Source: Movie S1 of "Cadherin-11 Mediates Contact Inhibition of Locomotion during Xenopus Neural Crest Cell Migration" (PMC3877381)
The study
The authors use Xenopus laevis embryos, tissue explants and single cells to test what the adhesion molecule cadherin-11 (Xcad-11) and Wnt/PCP signalling do in the behaviour of cranial neural crest (CNC) cells, including how the cells respond to contact with each other.

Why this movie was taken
In situ staining gives only snapshots, so labelled CNC was transplanted into embryos and filmed live. This is the wildtype graft, the reference for grafts in which Xcad-11 or Wnt/PCP signalling is disturbed. The grafted cells carry GAP43-GFP (green, cell membranes) and H2B-mCherry (red, nuclei; may look orange or yellow where it overlaps green). Single panel, lateral view, anterior to the left and dorsal to the top. Spinning disc confocal, 10x air objective, one image every 10 min from stage 19 to stage 26; the printed clock runs from 00:00 to 12:40 (hours:minutes). Scale bar 100 µm.

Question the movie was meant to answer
How do the position, shape and arrangement of the grafted wildtype CNC cells in the embryo change, if at all, over this period?

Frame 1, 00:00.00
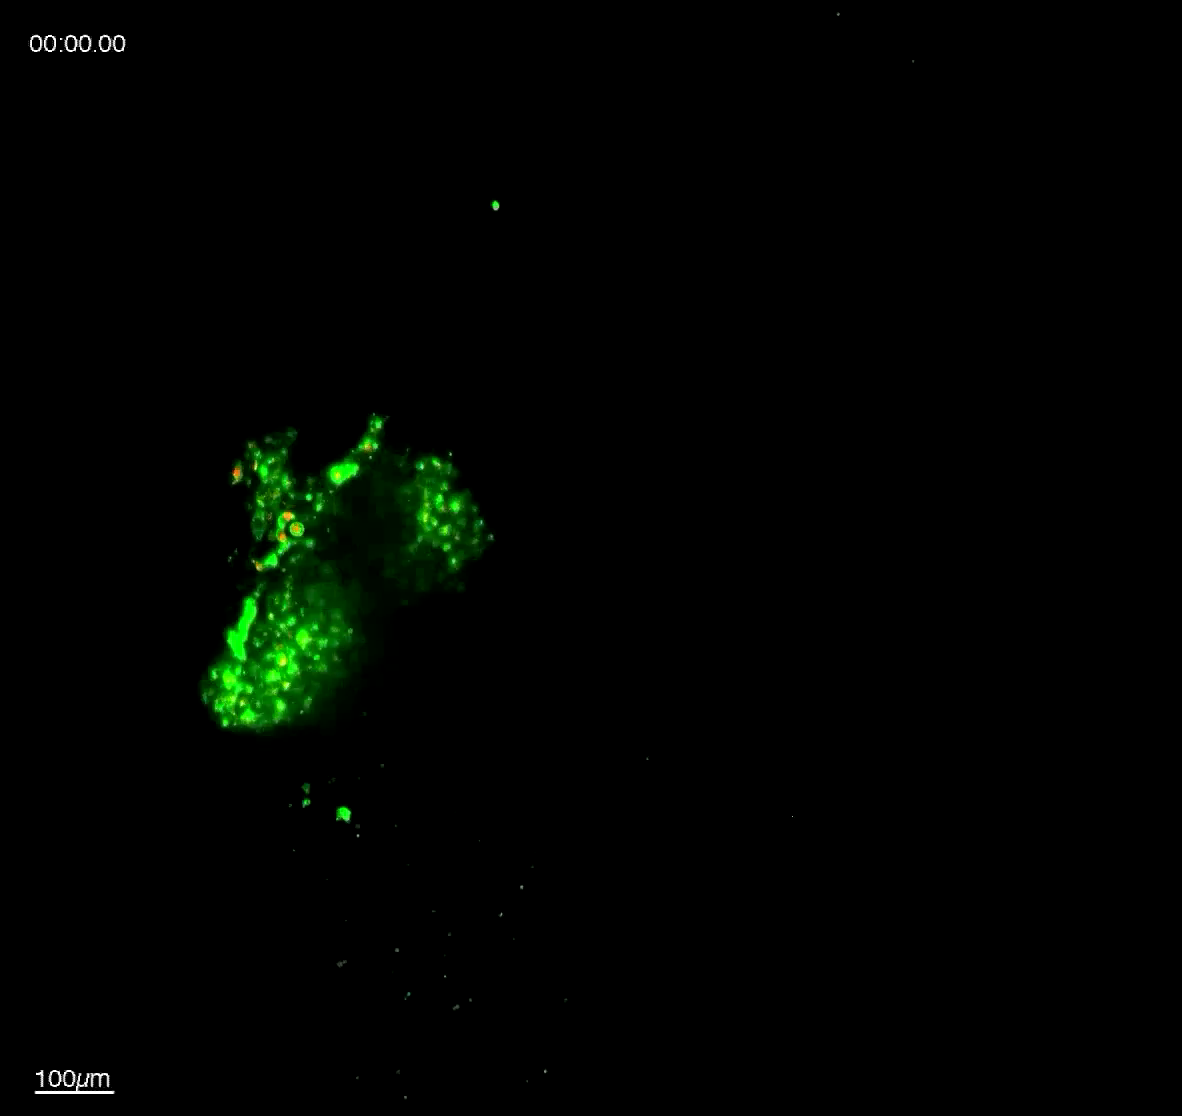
Cranial neural crest cells arise at the border of the neural plate, undergo an epithelial-to-mesenchymal transition, and migrate ventrally beneath the ectoderm to build the cartilage and connective tissue of the face and pharyngeal arches. From other work, *Xenopus* crest starts out as a cohesive sheet and splits into mandibular, hyoid and branchial streams. Cells within it stay loosely attached while contact inhibition of locomotion, which depends on Wnt/PCP signalling, turns protrusions away from neighbours and toward free space. Cadherin-11 is thought to help balance cohesion against dispersal. This wildtype graft sets the reference for disturbing either one; GAP43-GFP outlines the membranes and H2B-mCherry marks the nuclei.

At about stage 19 the graft is still largely cohesive but already uneven. A dense anterior-ventral lobe with a smooth, rounded front holds many tightly packed cells, probably the future mandibular crest. A smaller posterior cluster is separated from it by a dim zone, where cells may be sparse or simply lie deeper than the focal plane. Dorsally, cells are looser, and a few are rounded with distinct nuclei; these could be dividing, dying or left on the surface by grafting. No separate long streams are present yet, and one frame cannot show whether the lobes are moving.

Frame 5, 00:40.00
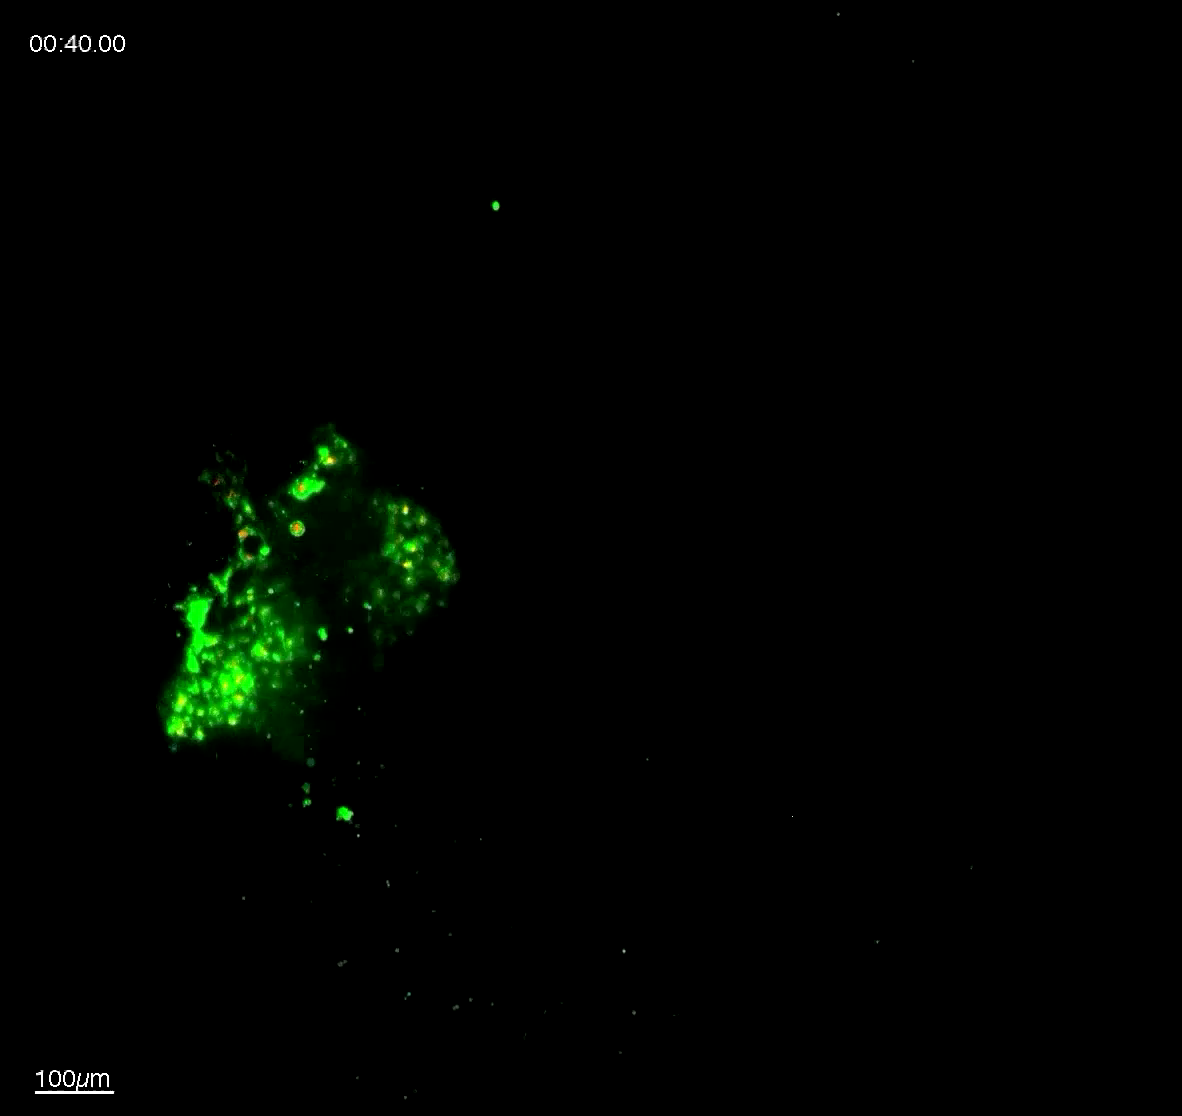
The graft is being carried anteriorly as a whole, while its posterior cluster also advances ventrally. The anterior lobe, posterior cluster and dorsal cells all shift roughly 40-50 µm anteriorly in steady steps, so this shared component probably reflects the embryo straightening or turning, not crest migration. The posterior cluster also descends about 50 µm, clearly more than the anterior lobe, as expected if these cells are beginning to migrate ventrally, though a slight tilt of the head could contribute.

The anterior lobe stays compact, but its rounded front becomes more angular and faint signal extends below its posterior side, perhaps from deeper cells. Dorso-anteriorly, the loose patch thins to a narrow strand, either because cells are joining the lobe or leaving focus. The two masses remain separate, without distinct streams.

One rounded dorsal cell noted earlier stays put while the graft slides past it, so it is probably a loose cell outside the moving tissue.

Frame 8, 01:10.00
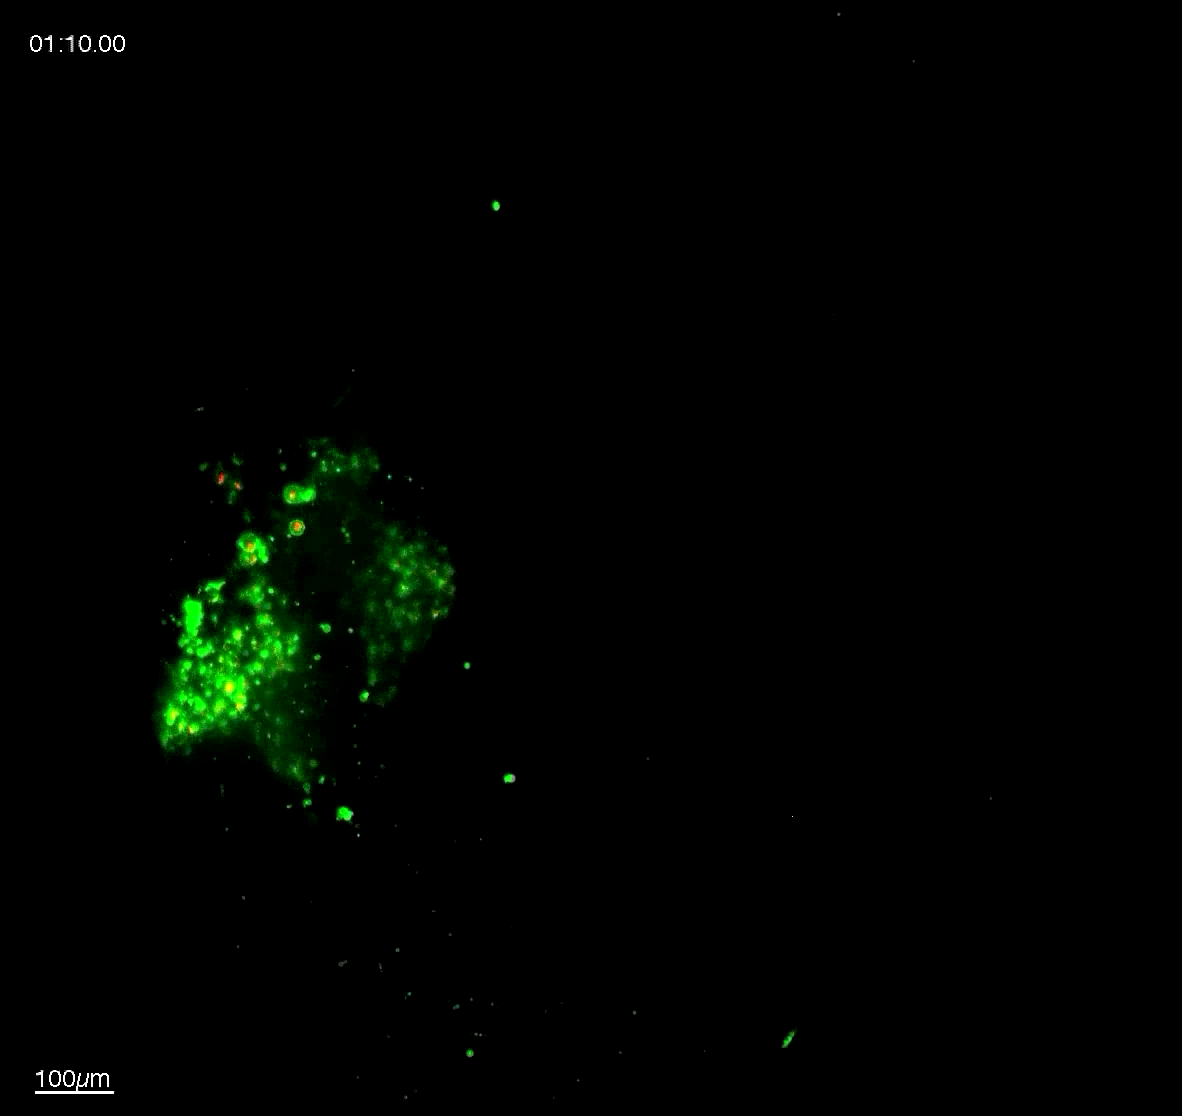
The crest is now advancing ventrally on two fronts, while the anterior drift of the whole graft has almost stopped, so the movement is harder to explain by the embryo turning. The posterior cluster narrows into a tongue whose tip descends about 50 µm in 30 minutes. Its dorsal edge also falls, but less, so the cluster is both moving and elongating. Behind the anterior lobe, the faint ventral signal extends by roughly 40 µm and resolves into grainy, cell-like texture, supporting the idea that it comes from deeper crest cells, probably moving beneath the ectoderm.

The lobe's anterior tip barely advances, leaving a concave edge beside this new prong; an obstacle such as the eye could shape it, but no eye is visible. The gap between lobe and cluster persists. These projections are probably early streams, though their identity is uncertain. Cells at each front remain grouped rather than scattering, consistent with collective migration. The dimming cluster may be sinking deeper or leaving focus.

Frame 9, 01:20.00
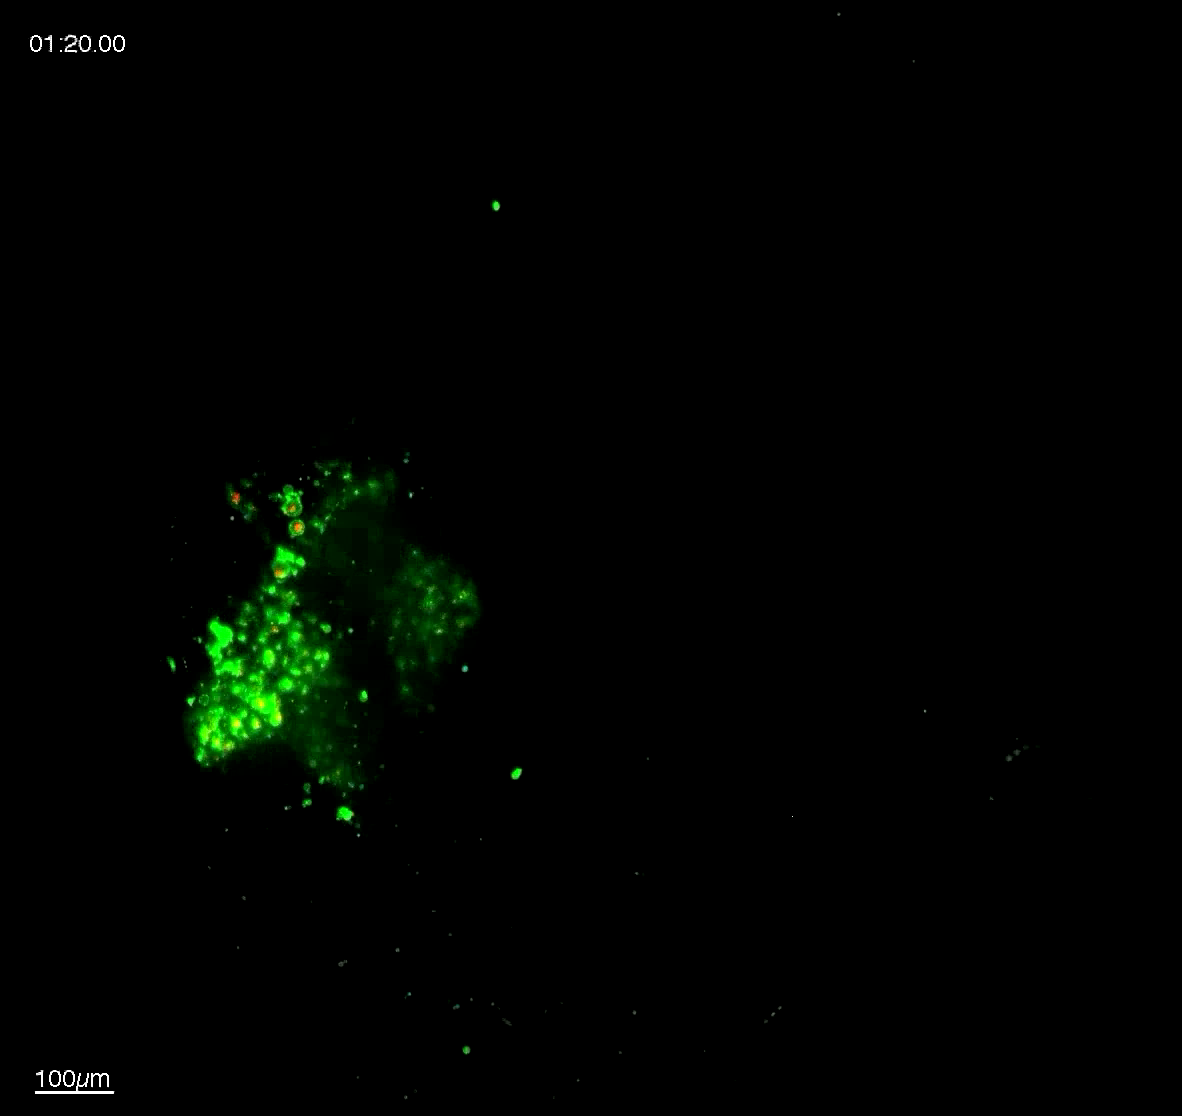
The whole graft is being carried posteriorly and slightly ventrally by the embryo, so little of this step can be credited to crest migration. The anterior lobe, dorsal cells and posterior cluster all shift posteriorly together, the lobe by roughly 45 µm in 10 minutes. That is fast for crest cells crawling, and the gap between lobe and cluster is preserved. Ventral parts swing farther than dorsal ones, which suggests that the embryo also rotated a little in its mount. This reverses the earlier anterior drift, so that drift was probably embryo repositioning rather than steady straightening.

The ventral prong and the cluster's tongue keep their shapes and gain no clear ventral ground relative to the lobe. The rounded dorsal cell and a bright cell beside the tongue stay put as the graft slides past, supporting the view that such cells lie outside it. The lobe's cells look crisper while the cluster fades, probably because tilt changed their depth.

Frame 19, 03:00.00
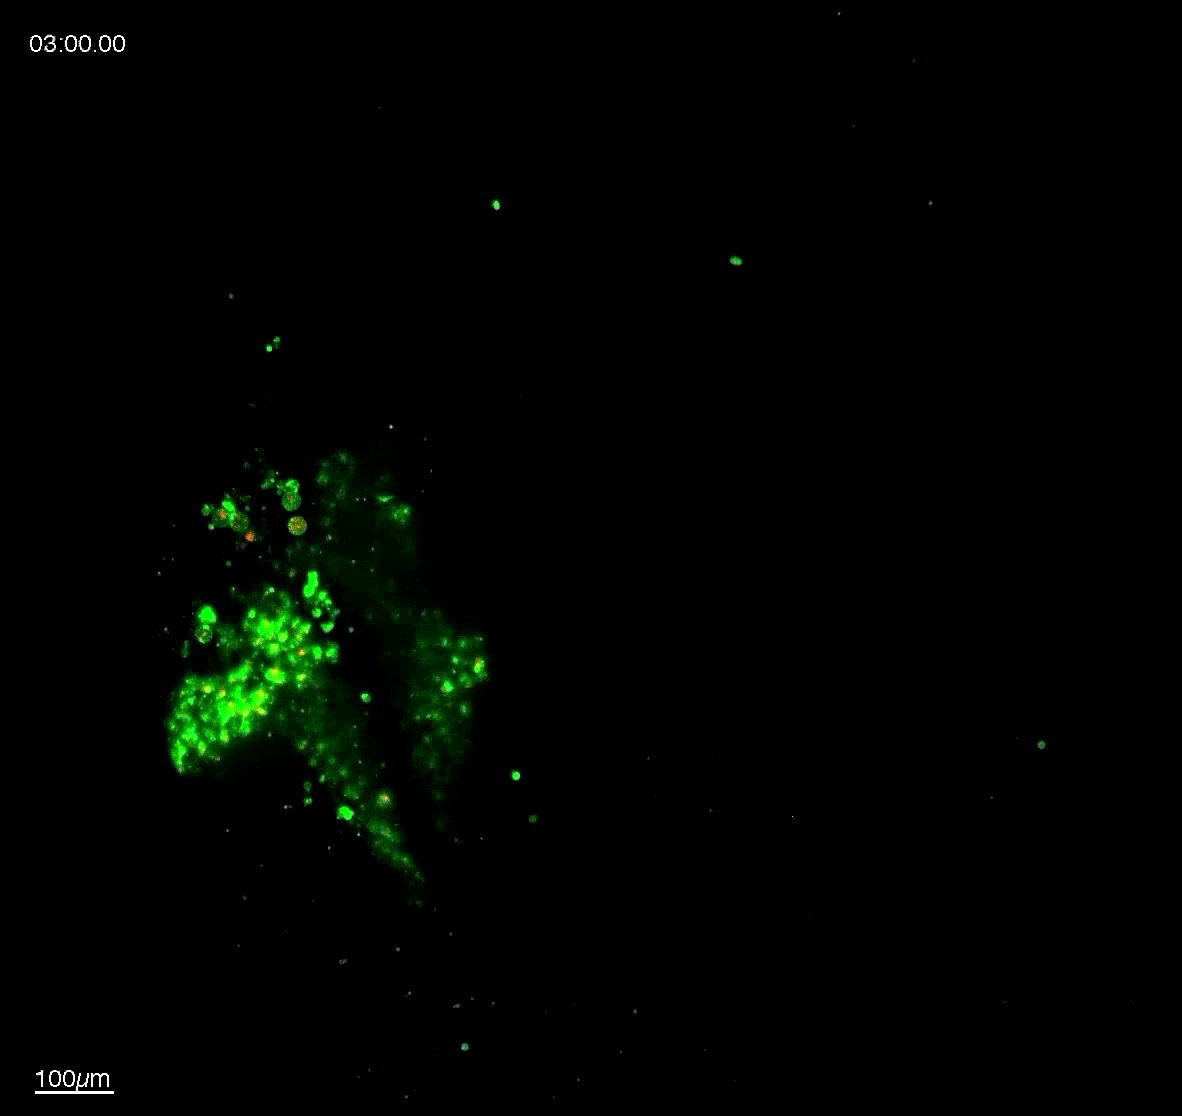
The crest is now resolving into separate streams, and this time the change is migration and reshaping rather than embryo drift. The dorsal part of the graft stays near its former level while its ventral projections lengthen in different directions. The deeper prong becomes a narrow file of distinct cells, its tip moving about 150-160 µm ventrally and posteriorly (roughly 1.6 µm/min). The posterior cluster's tip descends about 150 µm but its dorsal edge only about 80 µm, so it both travels and stretches. The prong is rooted in the lobe, so both probably belong to mandibular crest, with hyoid and branchial crest in the cluster behind; no landmark is labelled, so these identities are guesses.

The lobe extends slightly anteriorly. A transient hole opens in its dorsal half by 01:50 and is gone by 03:00, so its cells can separate and regroup, although changes in depth could contribute.

Dorsally, one rounded cell's H2B-mCherry spreads from a compact nucleus through the cell without visible division, which favours a dying cell left behind by the graft.

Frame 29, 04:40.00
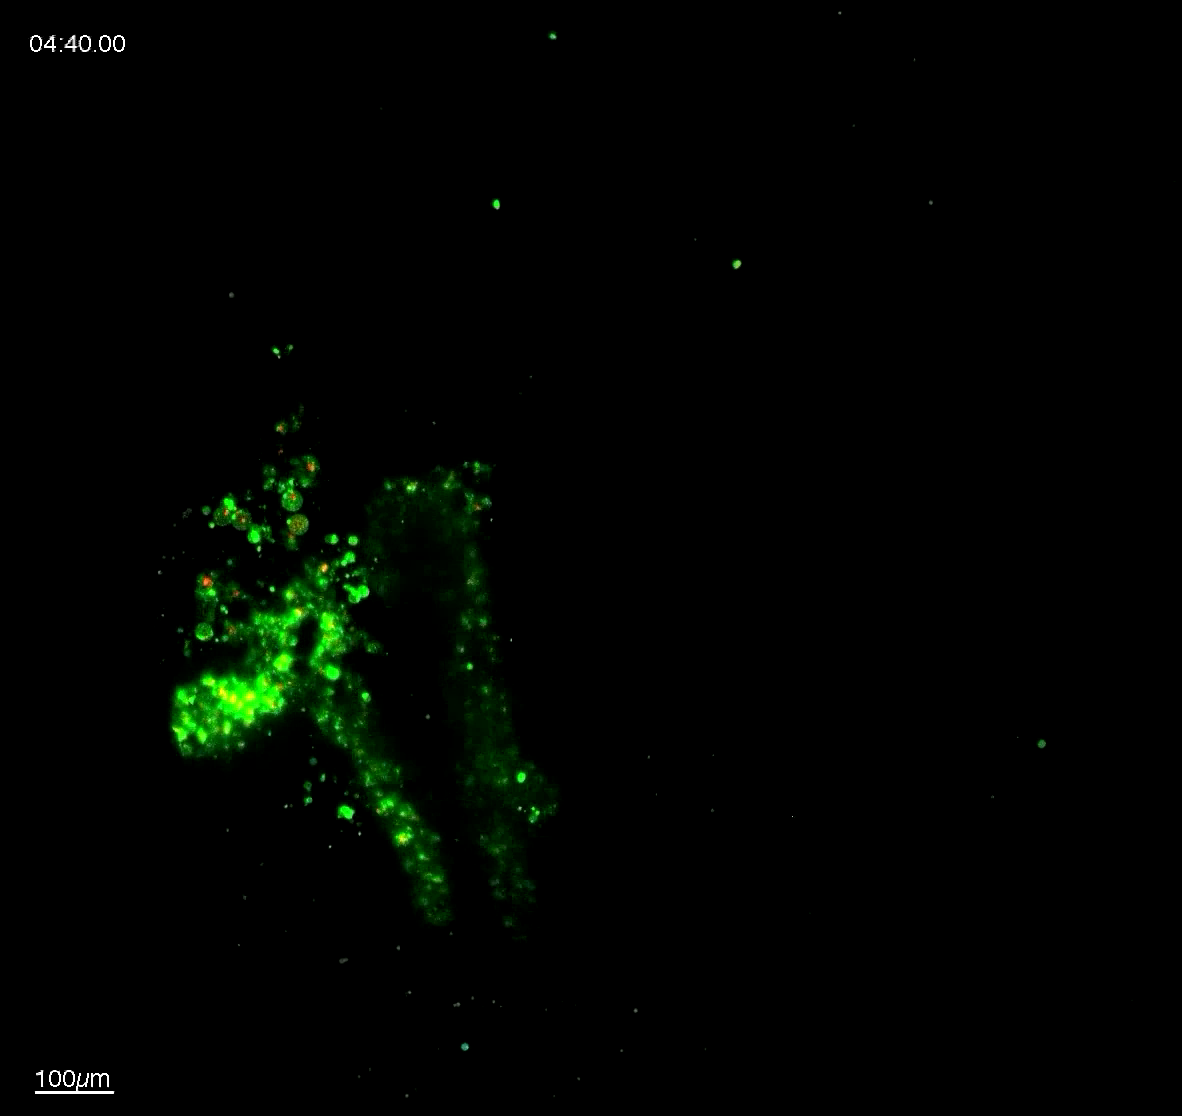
The two crest streams are now elongating into distinct columns, while the lobe holds its ground. The posterior stream's tip descends about 130 µm ventrally while shifting posteriorly, mostly before 03:50, until it reaches the level of the front stream's tip. The tail stretches behind it: a thin line of cells now links the tip to an arc of dorsal cells, so followers are probably feeding in from above. That arc moves about 75 µm posteriorly while the lobe and front stream shift by less than 20 µm and do not turn, so the posterior crest is spreading away from them rather than being carried. It borders a dim oval region, perhaps the otic placode, though the placode itself is unlabelled.

The front stream gains only about 35 µm, stalling after 03:50, but its thin tip becomes blunt and well filled, as if trailing cells have caught up. The cell-poor corridor between the columns persists, consistent with streams kept apart by inhibitory cues from neighbouring placodal cells, known from other work (PMC6497294).

The lobe remains compact. A slit opens from 03:50 between its dorsal part and the front stream's root, so cells there may be starting to come apart, although the earlier hole closed again.

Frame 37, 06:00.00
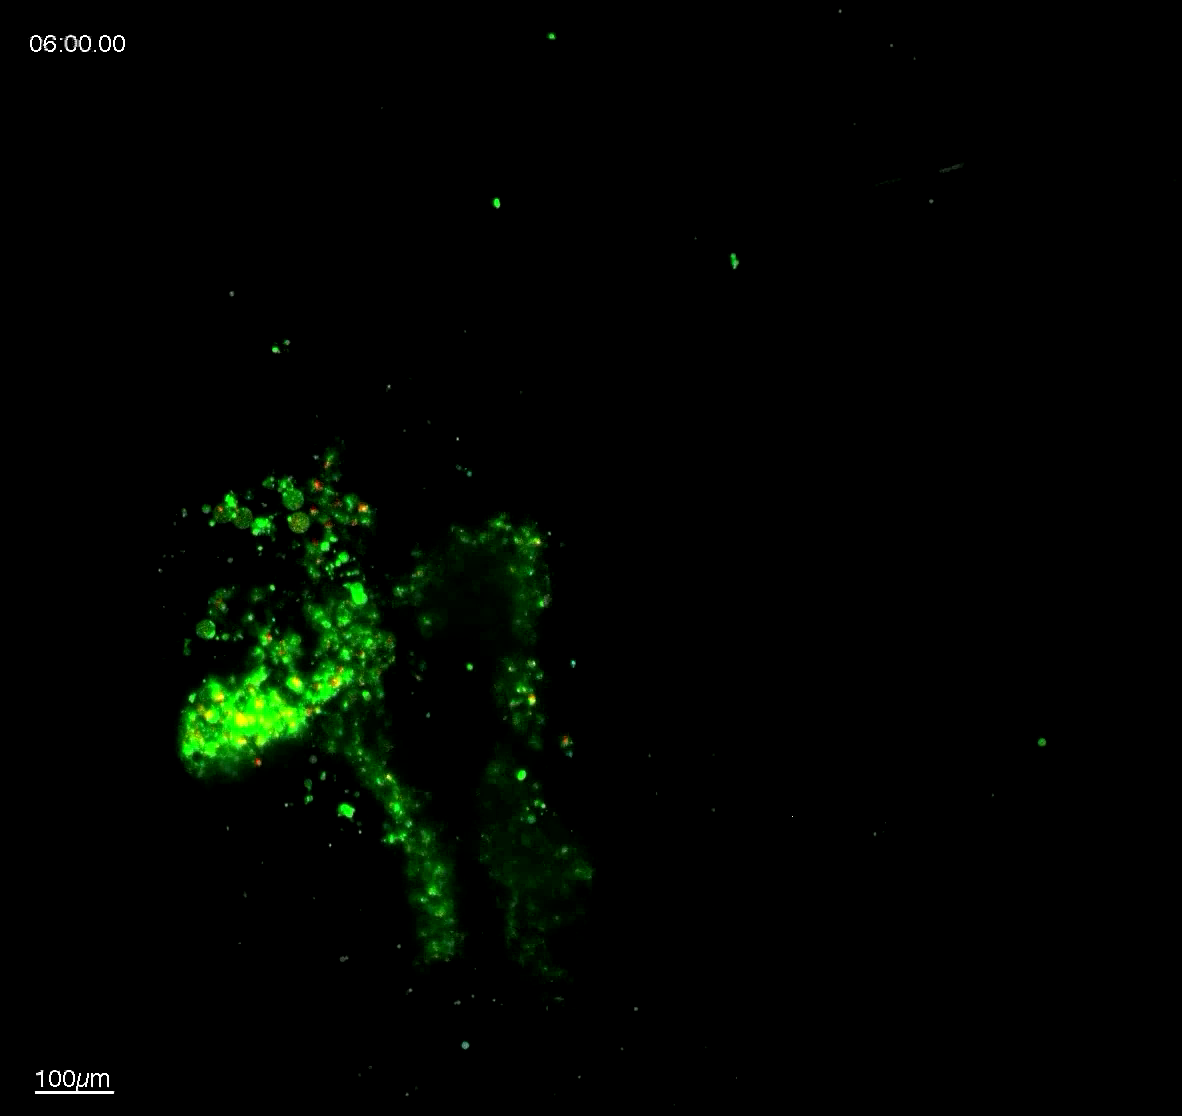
The posterior crest column is fanning out and beginning to subdivide, while the lobe and front stream gain little ground of their own. Between 05:30 and 05:50 all parts of the graft drop ventrally by a few tens of µm while the rounded, stationary cells stay put, so that step is mainly the embryo shifting. It accounts for most of the front stream tip's 45 µm descent.

The posterior column's bulge exceeds this drift: it descends about 100 µm and spreads posteriorly, making its ventral part a broad, forked front. These are possibly early branches bound for different arches, although the dim signal limits certainty. Above it, the column thins to a near gap, as if the leaders are outpacing followers or mid-column cells have left focus. The dorsal arc moves about 60 µm posteriorly; the embryo turns by only about 3°, which explains roughly half of this, so its cells also keep spreading away from the lobe.

The slit between the lobe and the front stream's root shrinks and is filled by 05:50, so it was not a lasting separation; the cells there still rearrange and re-establish close packing.

